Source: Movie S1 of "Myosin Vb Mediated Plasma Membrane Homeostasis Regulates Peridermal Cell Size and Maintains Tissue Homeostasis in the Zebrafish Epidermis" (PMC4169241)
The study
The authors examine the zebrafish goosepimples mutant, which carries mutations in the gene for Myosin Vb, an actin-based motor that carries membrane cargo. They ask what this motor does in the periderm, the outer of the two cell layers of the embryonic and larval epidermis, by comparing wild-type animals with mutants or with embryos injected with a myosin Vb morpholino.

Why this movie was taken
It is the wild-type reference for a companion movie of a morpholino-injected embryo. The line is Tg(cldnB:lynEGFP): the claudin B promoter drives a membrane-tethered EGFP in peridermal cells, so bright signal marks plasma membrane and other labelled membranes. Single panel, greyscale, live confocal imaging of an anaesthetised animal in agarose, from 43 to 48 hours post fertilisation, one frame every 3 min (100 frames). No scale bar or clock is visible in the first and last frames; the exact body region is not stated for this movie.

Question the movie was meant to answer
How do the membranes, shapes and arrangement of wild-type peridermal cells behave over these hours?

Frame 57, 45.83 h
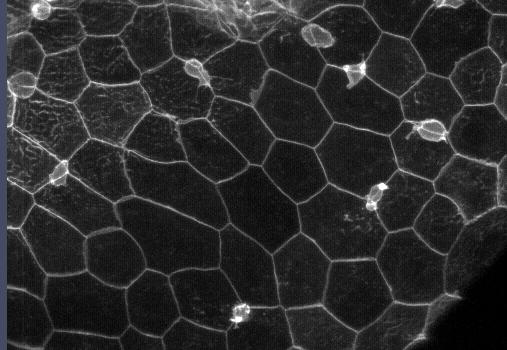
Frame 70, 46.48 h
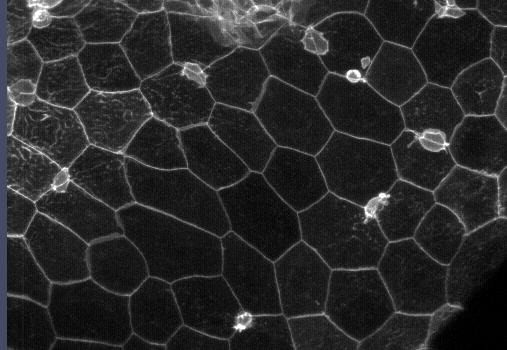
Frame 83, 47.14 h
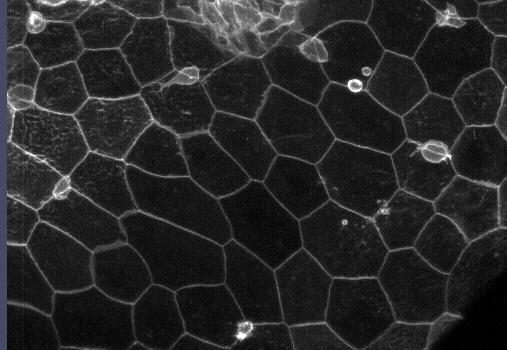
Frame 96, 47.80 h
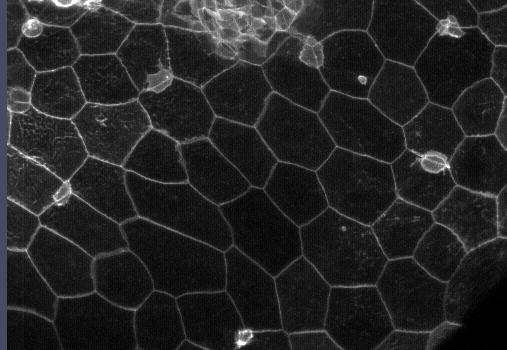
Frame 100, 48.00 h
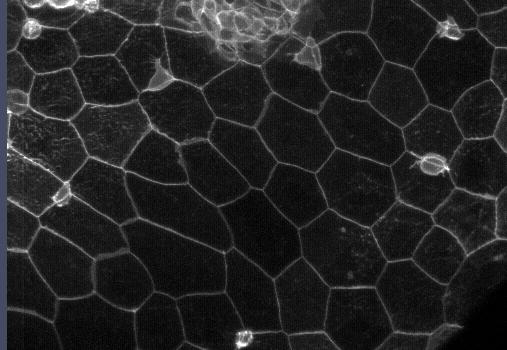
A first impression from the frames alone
Fragments wait for very different times, then disappear within minutes. Frames: the upper-right sphere keeps its bright membrane for about an hour, then shifts across the border at 47.55 h and is gone by 47.70 h. Its smaller companion shifts into a different peridermal cell's outline and fades near 48.0 h. The right-central round body vanishes in one step by 46.89 h. Inference: waiting followed by abrupt loss fits a trigger such as uptake, rupture, acidification of a phagosome or release from the surface, rather than gradual bleaching. If uptake is right, two peridermal neighbours each took part of one corpse.

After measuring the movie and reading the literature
Dead-cell pieces wait, then some suddenly vanish
In the skin of one normal zebrafish embryo, three of five followed pieces from two broken-up cells lost their glow within about six minutes, and two of these, from the same cell, had first stayed bright for over an hour and then moved inside the outlines of two different skin cells; what removed them is untested.

What removes the pieces is untested: this single-colour movie has no depth series, phagosome probe, or label for basal cells or macrophages. What can be seen is how pieces of two disintegrating cells in one wild-type embryo disappear.

Five pieces were followed. Three of five lose their signal in one or two frames; one fades gradually and one crumbles over about 9 min. Two of five waited over an hour first, and both came from the upper-right cell.

The sphere stays 63 min on a border, then slips into the lower cell's outline while its local signal drops from 152 to 54 to 37 in successive frames. Dim ghosts deeper in that cell might be its remains, but specks present there at other times are as strong, so that test failed.

The companion rests 75 min. Some 10-15 min after the sphere goes, it moves 4, 15 and 21 pixels in successive frames, stops for two frames well inside the upper cell's outline, and dims from 80 to 29 in one frame where it stands. It never changes outline, contrary to the first reader. This order, move, stop, dim in place, is seen in one piece of five, and the movie ends with it.

The right-central body drops from 128 to 49 in one frame, but had rounded off only minutes earlier and did not travel. Specks seen afterwards were in that cell before too. Beside it, a small ball shifts and then fades slowly, 171 to 80 over 54 min, against any general rule. Borders dim by only a sixth in the same period and drift is below a pixel per frame, so bleaching and drift do not explain the abrupt losses.

For the companion, uptake, inward carriage and failure of the corpse membrane fits best. A peridermal eater is the likeliest single option at 35%; basal cell, migrating phagocyte, surface wash-off, sinking and lysis remain. The paper's own statement that wild-type periderm shows minimal lysosomal degradation counts against it. That two peridermal neighbours shared one corpse I put at 20%.

Movies S2-S4 show no comparable event in sampled frames, but are poor controls. The source paper does not describe it in the passages searched or in Figs 4 and S6. Nearest is PMC6400930, where epidermal neighbours engulf apoptotic bodies; delayed corpse membrane breakdown is known in worms. What remains new is the timing of a few single pieces in undamaged skin: a modest new case of a known kind.

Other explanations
For the companion; with the 47% above these sum to 100%.
1. Unlabelled macrophage or other migrating phagocyte: 20%. For: abrupt start after long rest; steps up to 10 micrometres per frame. Against: it stops for two frames inside one outline, and no visiting cell is recognised (such a cell would be unlabelled, so weak evidence).
2. Loose debris on the apical surface that rolls and washes off: 15%; more likely for the sphere, which slides off its border while dimming. Against: companion stops and dims in place, and the two move in opposite directions.
3. Leaving the imaged depth without uptake: 8%; would also give the dim hollow shapes of frames 92-93. Against: nearby borders stay equally sharp.
4. Rupture or lysis without uptake: 9%; at least as good as uptake for the right-central body, which vanishes without travelling.
5. Bleaching, drift or splice: about 1%. Borders lose only about a sixth over 30 frames and drift is small. Bleaching or slow degradation could explain the gradual ball.

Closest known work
Nearest: PMC6400930 (opened in passages). Zebrafish larval epidermis: dying basal stem cells release apoptotic bodies, neighbours engulf several, 1-5 micrometre vesicles; macrophages take larger corpses (about 8.6 micrometres). Same: live clearance of fragments of similar size in the same bilayer. Differs: death induced; dying cell and eater basal. Left as new: only the timing of single pieces in unmanipulated skin (long rest, inward move, abrupt dimming), without proof of uptake.
PMC11578469 (opened in passages): neighbours take up vesicles from dying epithelial stem cells; same tissue, signalling question.
PMC13522565 (opened in passages): embryonic surface epithelium takes up apoptotic cells at its basal side, and epithelial arms push corpses; earlier embryo.
PMC11581207 (opened in passages): engulfed C. elegans polar body membrane stays intact in the phagolysosome, then breaks and reporters disperse; same wait-then-break logic, different organism and corpse.
Rasmussen et al. 2015 (epidermal phagocytes of axon debris): not found in the index, not opened, known here only as a citation in PMC6400930.
PMC10110399 (abstract only): Langerhans cells engulf axon debris in adult epidermis.

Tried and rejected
Rejected: bleaching, drift and splicing as causes of the abrupt losses; the claim that the companion enters another cell; my own earlier use of right-central puncta as breakdown products, since such specks are there before; sphere ghosts as proof of transport, since control specks are as strong. Discarded measurements: right-central windows with wrong coordinates and the north-east track that locked on a vertex; upper-cell watershed split by the fragment, replaced by hand-placed seeds; the leaking lower-cell segmentation (about 10,400-11,100 px).

